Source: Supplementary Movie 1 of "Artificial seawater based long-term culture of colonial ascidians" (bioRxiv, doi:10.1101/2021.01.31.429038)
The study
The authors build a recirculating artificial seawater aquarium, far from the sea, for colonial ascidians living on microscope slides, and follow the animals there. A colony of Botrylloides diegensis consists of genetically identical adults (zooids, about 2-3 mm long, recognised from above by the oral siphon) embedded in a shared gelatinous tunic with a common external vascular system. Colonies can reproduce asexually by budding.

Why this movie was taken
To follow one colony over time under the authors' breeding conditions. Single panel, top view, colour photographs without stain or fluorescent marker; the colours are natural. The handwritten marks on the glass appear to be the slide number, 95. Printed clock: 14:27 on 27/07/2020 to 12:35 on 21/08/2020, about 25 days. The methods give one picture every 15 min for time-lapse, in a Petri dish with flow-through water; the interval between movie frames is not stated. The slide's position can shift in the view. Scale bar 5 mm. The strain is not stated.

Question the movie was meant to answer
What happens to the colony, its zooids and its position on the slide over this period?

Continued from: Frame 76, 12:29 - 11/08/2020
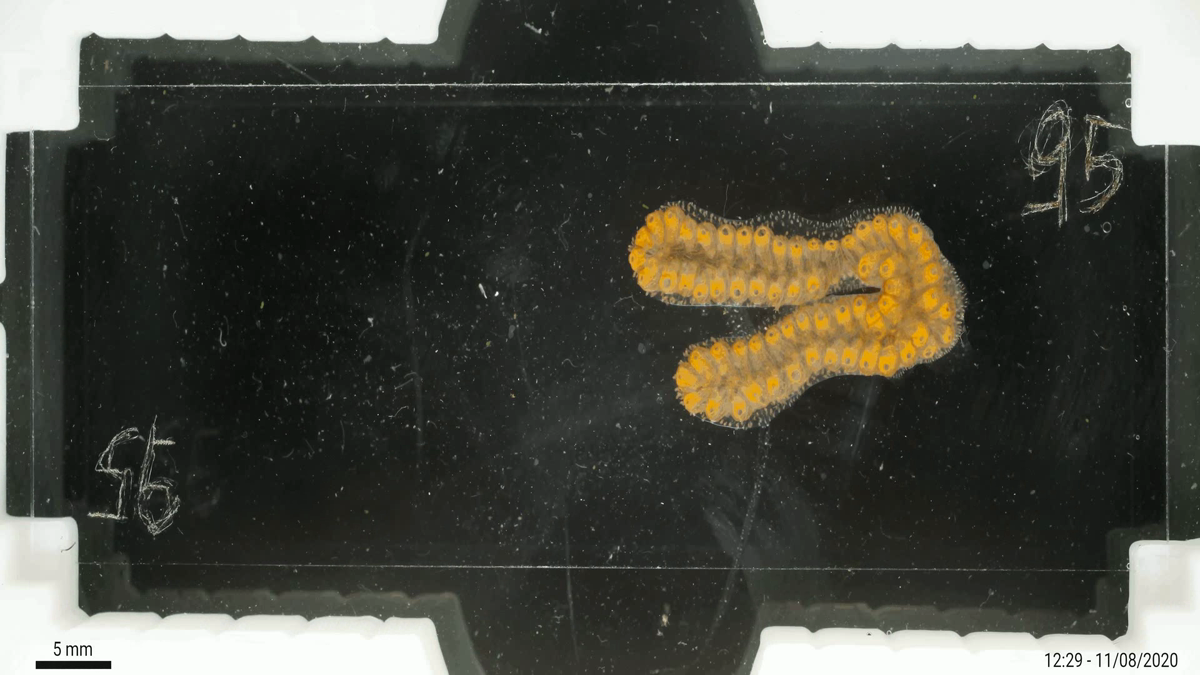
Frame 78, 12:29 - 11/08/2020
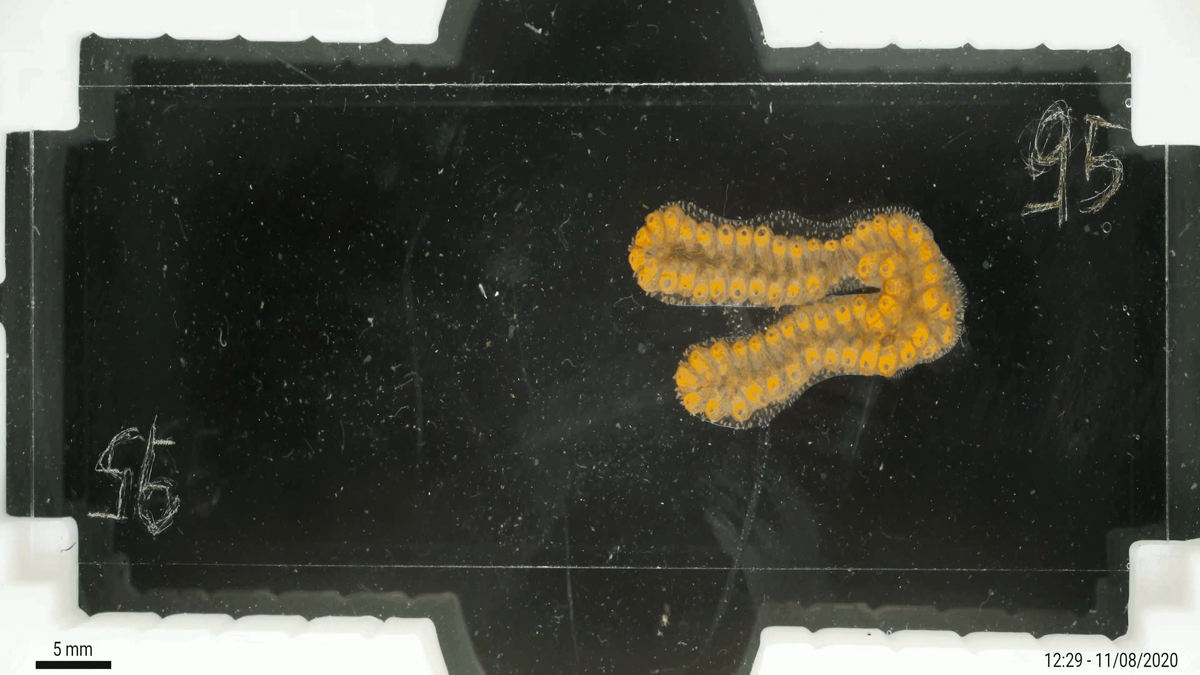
The colony has not had time to do anything here: the printed clock still reads 12:29 on 11 August, and every zooid, siphon and ampulla is unchanged, so this is almost certainly the same photograph repeated. The stillness therefore says nothing about whether the zooids have stopped growing, feeding or advancing.

The open questions stand. The mature zooids still have mostly open siphons, and those at the outer corner of the bend are no more crumpled or withdrawn than before, so their possible early regression gains no support and is not ruled out either. If the roughly six-day cycle holds, the next takeover should fall around 12-14 August, with siphons narrowing first.

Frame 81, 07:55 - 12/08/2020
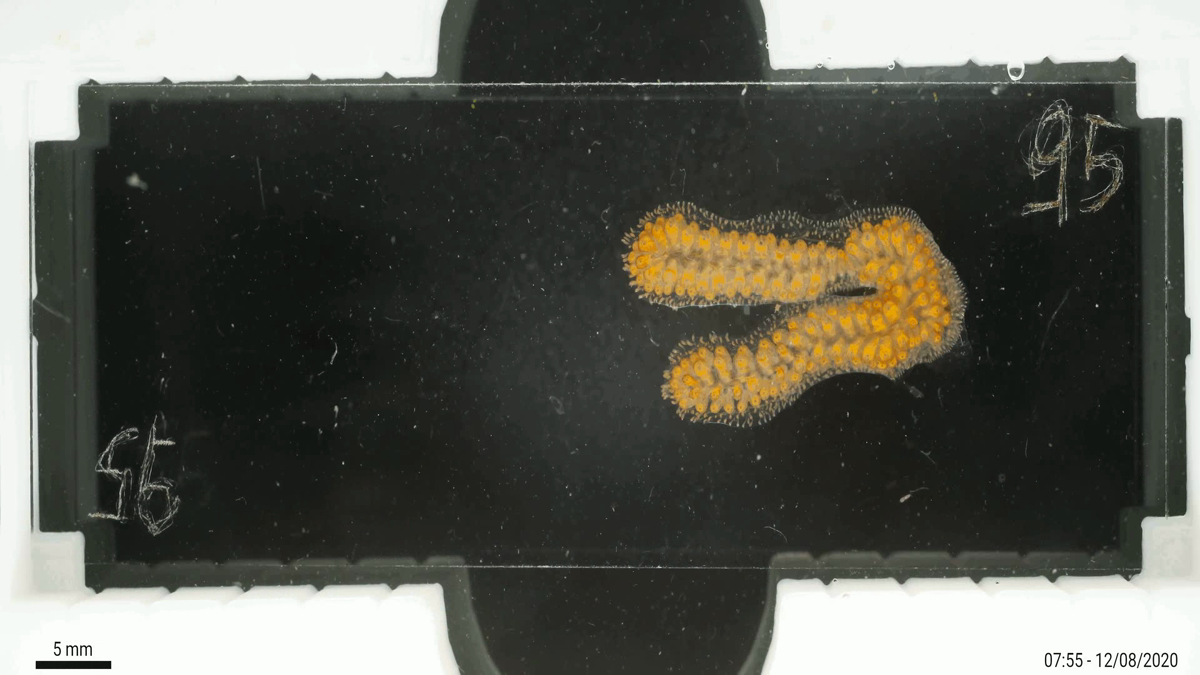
The colony has very probably entered its third takeover, with both generations again visible together. Within 19 hours the wide-siphoned adults have shrunk or contracted, and most of their siphons have narrowed or shut. Small, rounded, deeply pigmented bodies, many with a tiny opening, now line the outer flanks of both arms and crowd around the outer bend. These are probably buds opening their own siphons as the adults stop feeding. Simple contraction could explain the closed siphons, but not so many extra small bodies. Resorption itself is not resolved.

The onset falls about five to six days after the previous takeover, supporting a roughly six-day cycle. The changes reach both arms, so the bend may be ahead, but regression is not confined there.

As the zooids drew inward by up to about 1 mm at the bend, they exposed an ampulla-filled border. The rear tunic edge held still while the free tunic edges advanced about 0.5-0.8 mm, so the tunic can spread even as zooids shrink.

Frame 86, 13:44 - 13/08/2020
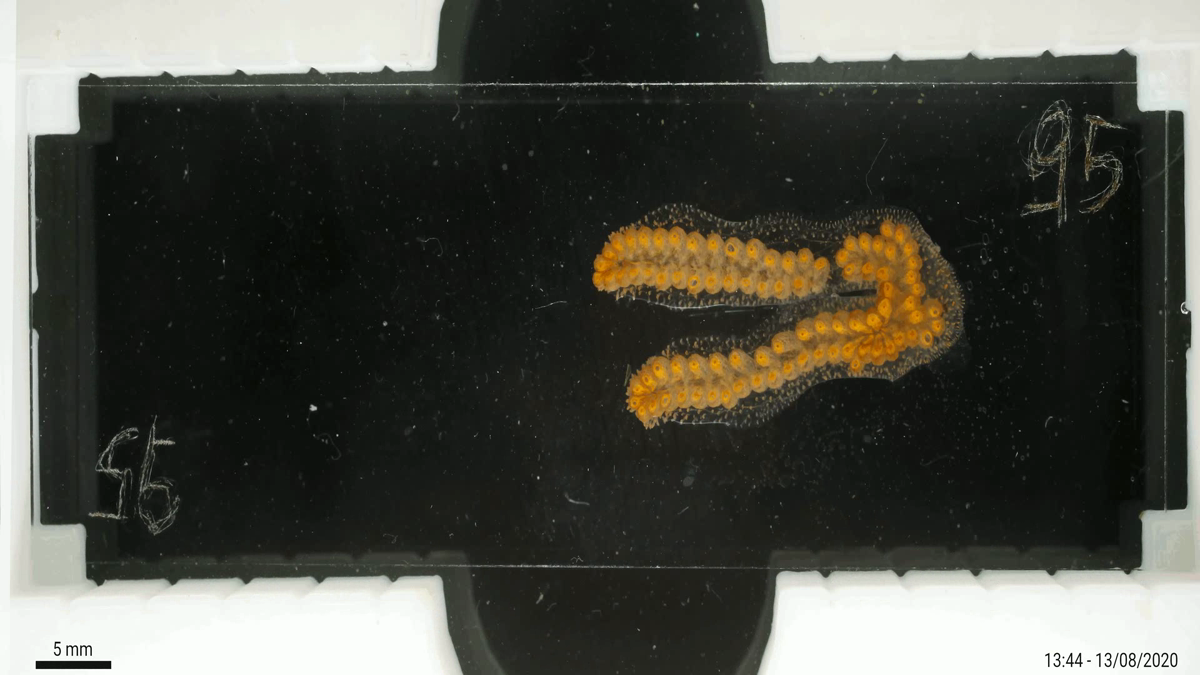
The colony has very probably finished its third takeover, about six days after the second. Within 30 hours the mixed crowd of fading adults and buds gave way to about 85 rounded zooids, up from about 65, in neat double rows, many with siphons starting to open. This supports reading the small bodies of 12 August as buds, though resorption went unsampled. Darker, crumpled bodies converging at the corner of the bend and at the shorter arm's tip may be adult remnants or contracted new zooids.

The gap between the longer arm's double row and the bend cluster has reopened. This restores the case for separate cloacal systems that I weakened on 11 August.

Zooids at the free ends advanced about 2.3 mm (longer arm) and 2.7 mm (shorter), now meeting the tunic margin where an ampullar fringe led before. The rear edge stayed put, leaving broad clear tunic behind. The remaining ampullae look smaller and more dot-like, perhaps contracted. This generation has therefore settled forward within the shared tunic, moving the zooids without the tunic's rear following.

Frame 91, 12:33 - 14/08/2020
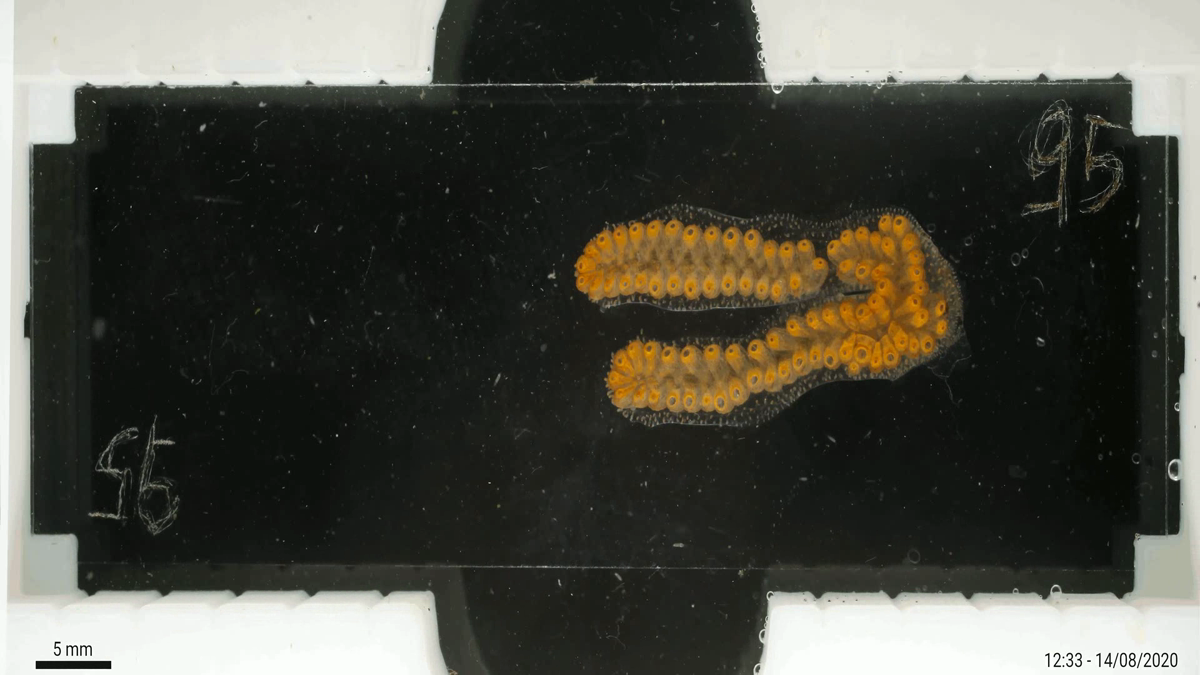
The new generation has moved from settling to growth, one to two days after takeover, and is very probably feeding throughout the colony. Over 23 hours the zooids plumped and nearly all opened dark, round siphons, while the pale strips between the rows widened as the translucent bodies lengthened. Row order is largely kept, so these are the same individuals enlarging.

The crumpled patches at the corner of the bend and the shorter arm's tip are now fans of open-siphoned zooids, some at the bend among the largest. That favours contracted or not yet expanded new zooids there, although adult remnants could have been cleared between them unseen.

The free ends advanced about 1.1-1.3 mm on both arms, and the shorter arm's tip rounded out. The rear edge again stayed put, so its following forward remains unshown. The gap between the longer arm's double row and the bend cluster has narrowed as their end zooids grew, as in the last generation.

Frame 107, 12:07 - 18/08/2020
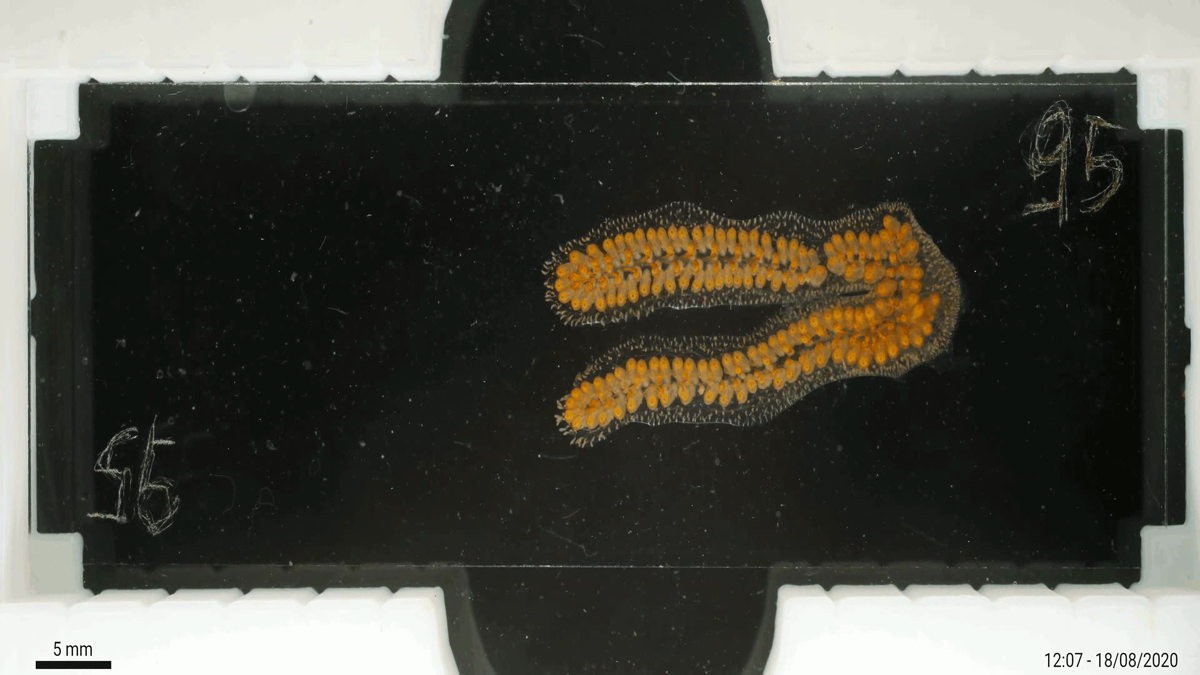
The colony is very probably finishing its fourth takeover, about five days after the third, with the old generation caught being resorbed. The adults enlarged until 17 August, when they crowded the tunic with wide-open siphons. Within the next 26 hours they gave way to about 115 slender, oval zooids, up from about 85, with pinhole siphons. Buds outnumbering the adults they replace explain the increase. Between the rows, where broad adult bodies lay, narrow gaps now hold dense pigmented clumps, spaced along the inner ends of the new zooids throughout the colony, some tailing toward the midline. Their regular spacing and place make them almost certainly the shrunken adults, so clearance is unfinished and feeding is probably paused.

Siphons also looked narrower on 15 August, then reopened, so narrowing alone does not signal takeover.

The leading zooids advanced about 1.6 mm on the longer arm and 3.5 mm on the shorter. The longer arm's zooids gained nothing during the takeover while its tunic edge ran ahead, so a new generation need not settle forward at once. The rear tunic edge barely moved. As the zooids drew inward, a wide ampullar border reappeared, and the gap beside the bend cluster reopened.

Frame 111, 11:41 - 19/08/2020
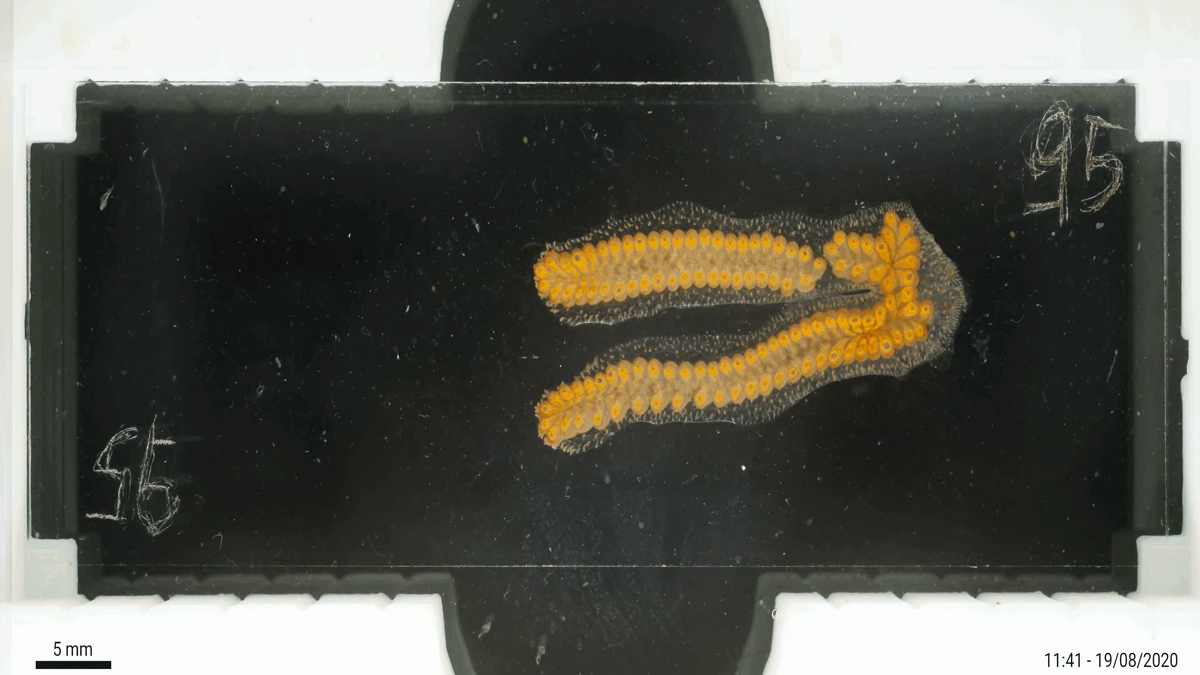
The new generation has switched on feeding within a day of the fourth takeover. Slender zooids with barely visible siphons have plumped into rounded animals whose siphons are nearly all open, and the narrow gaps between the rows have become continuous pale strips. At the bend, zooids radiate around common points as their cloacal systems organise. The small pigmented clumps between the rows have gone, which supports reading them as adult remnants, now cleared, although the widened strips could also hide them.

The leading zooids advanced about 1.5 mm on the longer arm and 1.7 mm on the shorter, outpacing their tunic edges (roughly 0.8 and 1.3 mm), so they again meet the front margin. Tunic may thus lead during takeover, with zooids catching up as they expand. The rear edge barely moved.

The border ampullae look smaller and more dot-like, as on 13 August; perhaps blood that swelled them during takeover has returned to the growing zooids. The gap beside the bend cluster persists.

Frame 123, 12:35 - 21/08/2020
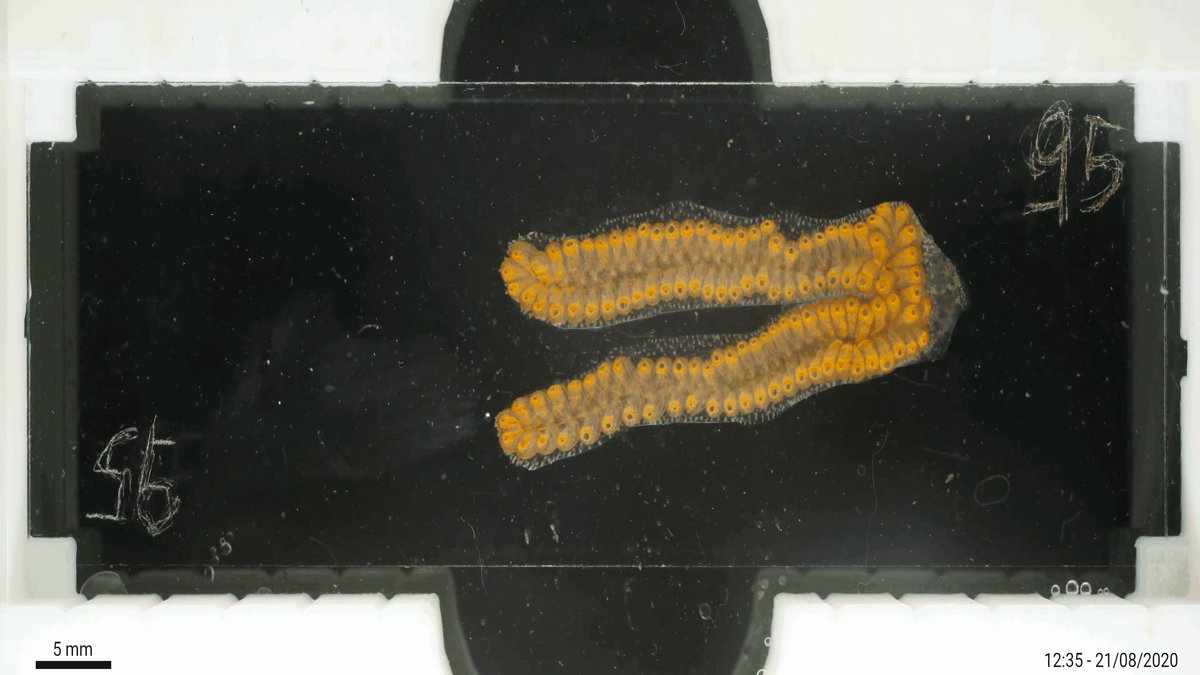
The zooids are in the growth phase of the fifth generation seen here, three to four days after the fourth takeover, and are very probably feeding hard through wide-open siphons. They enlarged and kept their row order, with no regression visible; I count about 115. Pale, striped bodies run inward from each siphon to a shared midline.

The rows beside the bend cluster met within a day, and by 21 August the pale strip runs through the former gap. The two cloacal systems may have joined, though the channel itself is not resolved and an earlier closure reopened at takeover.

The free ends advanced steadily, about 2.3 mm on the longer arm and 2.7 mm on the shorter, and enlarging zooids narrowed much of the ampullar border. The rear tunic kept its outline but changed inside: between 20 and 21 August most ampullae vanished from the lobe behind the bend, leaving cloudy tunic with scattered remnants. Vessels are probably withdrawing from, or dying in, this oldest part, although local damage is possible.

Over 25 days, four probable takeovers took the colony from about 35 to about 115 zooids. After the early loss of its rear margin, it mainly lengthened forward by roughly 2 cm rather than relocating.

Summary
This *Botrylloides diegensis* colony renews itself as it grows. Genetically identical zooids filter water through their own siphons inside a shared, vascularised tunic, and buds periodically replace them. In botryllids generally, the old adults die and are recycled to the buds.

On 27 July about 35 feeding zooids formed a bent band, and they enlarged without a change in number until about 30 July. Takeovers very probably followed around 31 July-1 August, 6-7, 12-13 and 17-18 August. Between them, small zooids in neat rows opened their siphons, plumped and lengthened their translucent bodies toward the shared midline. Numbers rose to roughly 50, 65, 85 and then 115. Adults and probable buds were seen together on 31 July, 6 August and 12 August, and on 18 August shrunken adult remnants almost certainly lay between the new rows, gone a day later.

The rear outer edge was lost by 2-3 mm before 1 August, probably trimmed with a blade, then barely moved. From 2 to 21 August both free ends advanced about 19 mm, turning the bent band into two long, almost parallel arms joined at the rear.

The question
The movie answers this clearly for colony growth and position, and well for the cycle of replacement, though not for single zooid lineages. The colony survived, more than tripled its zooid number and was still apparently feeding on 21 August. It extended along the slide rather than relocating: the frames of 2, 9, 13 and 21 August show the free ends advancing while the rear tunic stays near one place. The rearmost zooids did draw inward by about 2 mm, so the zooid population shifted forward more than the tunic did. By 21 August the rear lobe had lost most of its ampullae, so the rear may be starting to die back.

The changes between 30 July and 1 August, 5 and 7 August, 11 and 13 August, and 17 and 19 August support synchronised replacement every five to six days, slightly faster than the weekly cycle usual in botryllids (PMC8675491). However, lineages cannot be followed from above, counts are approximate, and one colony cannot show what breeding conditions contributed.

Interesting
Each takeover multiplied the zooids by only about 1.3-1.5, quite evenly over four cycles. Most adults may leave one successor and some leave two. I am fairly sure of the ratio, not of how buds are shared out; imaging from below, where buds can be traced to parents, would show this.

Both arms lengthened in the same direction at about 1 mm per day. This could mean persistent polarity set by the leading zooids or ampullae, or a response to flow or light. I am confident of the pattern, not the cause. Rotating slides relative to flow and light, or trimming one tip's ampullae, would separate these.

Ampullar borders broadened around takeover and narrowed as zooids enlarged, while the tunic front could advance without zooids (12 and 18 August). Blood may shift into the ampullae and tunic may spread independently. The pattern is moderately secure, blood movement a guess, since zooid withdrawal also exposes ampullae. Tracing labelled blood cells and measuring ampullar volume would test it.

Gaps between zooid groups in continuous tunic opened and closed with the cycle. One beside the shorter arm closed by 29 July, reappeared at the 1 August takeover and largely closed a day later; one beside the longer arm appeared by 7 August, nearly closed by 11 August, reopened at the next takeovers and filled by 21 August. Cloacal systems may repeatedly split and join. I am sure of the gaps, less of the channels; dye outflow and side-view imaging could resolve them.

